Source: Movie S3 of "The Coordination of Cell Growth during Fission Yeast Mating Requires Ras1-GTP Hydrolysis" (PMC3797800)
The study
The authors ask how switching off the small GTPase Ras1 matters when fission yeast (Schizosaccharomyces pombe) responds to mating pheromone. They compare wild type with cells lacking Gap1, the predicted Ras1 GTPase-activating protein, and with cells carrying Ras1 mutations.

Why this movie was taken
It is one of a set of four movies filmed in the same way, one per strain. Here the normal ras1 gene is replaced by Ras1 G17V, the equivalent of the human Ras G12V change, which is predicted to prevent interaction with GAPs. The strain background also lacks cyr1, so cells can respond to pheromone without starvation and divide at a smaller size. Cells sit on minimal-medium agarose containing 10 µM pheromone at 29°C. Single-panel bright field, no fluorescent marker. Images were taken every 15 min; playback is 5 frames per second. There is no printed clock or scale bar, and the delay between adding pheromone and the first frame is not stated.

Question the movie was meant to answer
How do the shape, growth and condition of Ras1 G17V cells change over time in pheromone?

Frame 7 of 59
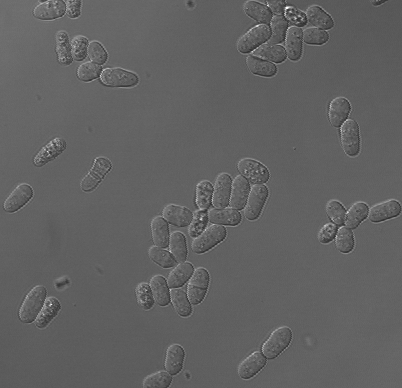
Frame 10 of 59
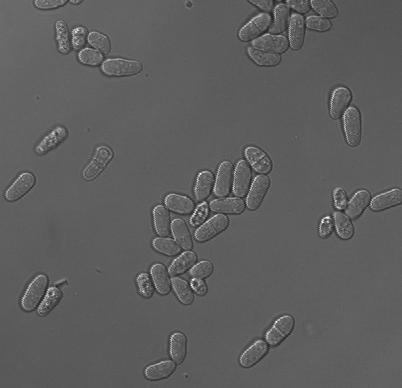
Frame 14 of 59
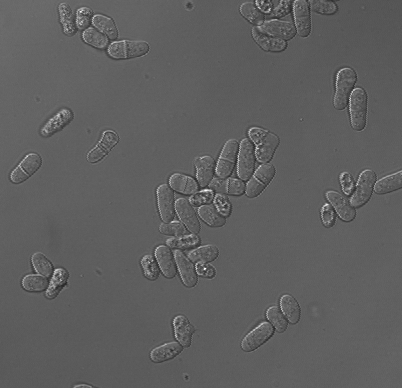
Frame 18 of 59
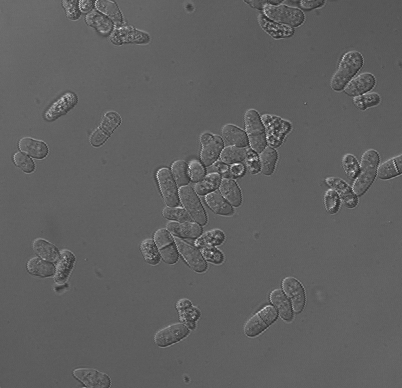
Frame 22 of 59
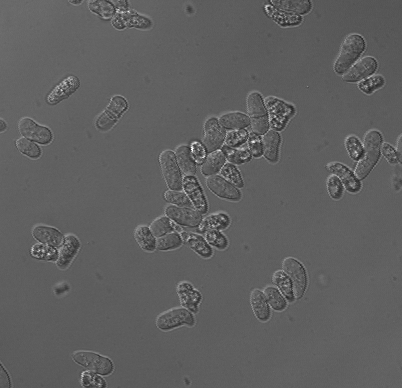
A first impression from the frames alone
Refilling often comes before misshapen growth, so lobes may mark repair sites. The central-chain sister is a plain rod before its first collapse and is notched, then bilobed, after refilling. The topmost chain cell is an oval while granular, refills by 9 and has a shouldered end by 14. The upper bottom-pair cell bumps, collapses, refills and bulges at the same place. The notes read misplaced growth as the cause of wall failure; the order here allows the reverse, where repair recruits wall synthesis and polarity to a wound. The far-left elbowed cell and the upper-right pin-shaped cell are possible counterexamples, because they deform without a clear earlier collapse.

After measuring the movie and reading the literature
Refilled yeast cells not clearly more misshapen
Twelve tracked fission yeast cells with overactive Ras1 shrivelled and then refilled in mating pheromone, but only four of the twelve later became misshapen, while ten others became misshapen without a clear earlier collapse, so lobes are not shown to mark repair sites.

The claim fails its main test. Of twelve tracked Ras1 G17V cells that shrivelled and refilled, four later became misshapen; ten others became misshapen with no clear earlier collapse. Deformation was 1.3 times as frequent per frame after refilling (interval 0.3-4.5), and 1.9 times (0.56-6.0) when both ambiguous cells were scored in favour of the idea. A sizeable effect is not excluded, and scoring was by one unblinded reader.

Collapse and refilling are real. The central-chain sister is a rod at frame 6, granular at 7, smooth at 8, shouldered by 10-11 and bilobed by 14-16. The upper bottom-pair cell collapses at 8-9, refills at 10 and bumps at 13. The third example is not convincing: the topmost cell's texture never clearly falls, and its shoulder is two daughters bending at a septum.

Other movies lean the same way. In S4 (Q66L), one of seven refilled cells lobed afterwards, five did not at the time and one was unclear. One grew a single straight shmoo; one stayed oval beside the debris it had ejected. In S2 (gap1 deletion) a three-armed cell formed with no granular frame. No collapse was seen in a few sampled wild-type cells. In S7 (G17V CRIB-GFP), active Cdc42 was already at a cell end before the collapses examined in most detail, and a leak-like speck lay away from the Cdc42 patch in one daughter. Three S7 details point the other way: Cdc42 spread along one flank after a dip, one daughter lobed where Cdc42 persisted after its dip, and one cell switched ends around its dip. These are visual readings; both numerical S7 tests failed.

The likeliest account is that fragile walls and misplaced growth run in parallel in these mutants. That is inference: no wall or leak marker was filmed. An unplanned pattern deserves a separate test: 13 of 29 daughters first collapsed within two frames of cell separation, about 3.4 times the later rate (interval 1.4-7.8), and 9 of 14 in S4 by eye. A weak new end would explain this but is untested.

The source paper shows lysis, multiple tips, wall deposits, disorganised actin and scattered Cdc42, not reversal or its order in what I read. Budding yeast is known to redirect secretion from the bud tip to a wound (PMC12975127), so the mechanism is plausible, but these movies do not show it making lobes.

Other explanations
1. Repair recruits polarity to a wound, so lobes mark repair sites. For: central-chain sister and bottom-pair upper cell, one S4 cell dipping at 10 and swelling at 17, flank spread in one S7 cell; mechanism known in budding yeast. Against: 8 of 12 refilled cells show no later lobe, 10 cells lobe without a dip, and the two visible leak sites (S4 debris, S7 speck) did not become the growth site. General cause about 0.07; contributor in a minority about 0.15.
2. Misplaced growth thins the wall and causes collapse. For: bottom-pair upper cell has its bump at 13 before the dip at 14; bottom-pair lower cell is lobed from about 20 and collapses at 44. Against as sole cause: 13 of 29 daughters collapse within 2 frames of separation, most while still plain. Contributor about 0.6, compatible with the best explanation.
3. Granularity is water loss or vacuolation without rupture. For: S7 cells become brighter and mottled and recover, with GFP apparently retained. Against: visible debris in S4 and a speck in S7. Integrated GFP not measurable. About 0.4 for some dips.
4. Focus artefact. Against: 1-3 frame dips in single cells with smooth neighbours. Below 0.05.
5. Crowding or bending at the septum produces the shape. Likely for the topmost cell and two packed upper-middle cells.

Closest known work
PMC3797800 (opened): same movies; lysis, multiple tips, scattered Cdc42. Left as new: individual collapses can reverse, and their order relative to shape change.
PMC12975127 (passages opened): nearest mechanism. In budding yeast, polarized exocytosis is directed from the bud tip to a laser-damage site, citing Kono et al. 2012. Same: a wound competes with the growth site. Differs: made wounds, another yeast; in the passages read, repair is followed by resumed growth and no lobe at the wound is described.
PMC13108886 (passages opened): ras1.G17V, prolonged Cdc42 and elongated shmoos in mating; no collapse and refill in the passages read.
Abstracts only: PMC13564130 (laser-damage protocol), PMC6070293 (wandering Ras1 patch and Gap1 feedback), PMC9671092 (local wall digestion and lysis in fission yeast mating).
What is left as new: the reversal in these mutants and, provisionally, its clustering after separation.

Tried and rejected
Tests the claim needs: (a) deformation hazard after refill versus never dipped: run, no association detected; (b) Cdc42 position before and after collapse: tried in S7, angular profile failed because ellipses were off-centre, visual reading only; (c) whether collapse leaks cell contents: S7 segmentation failed, discarded; (d) wall-synthase marker and laser wounds in wild type: cannot be run from these movies. S3 and S4 share size and frame count but are different films, correlation 0.03-0.08. Literature search on wound-versus-bud competition gave nothing direct; PMC12975127 came from a later search.

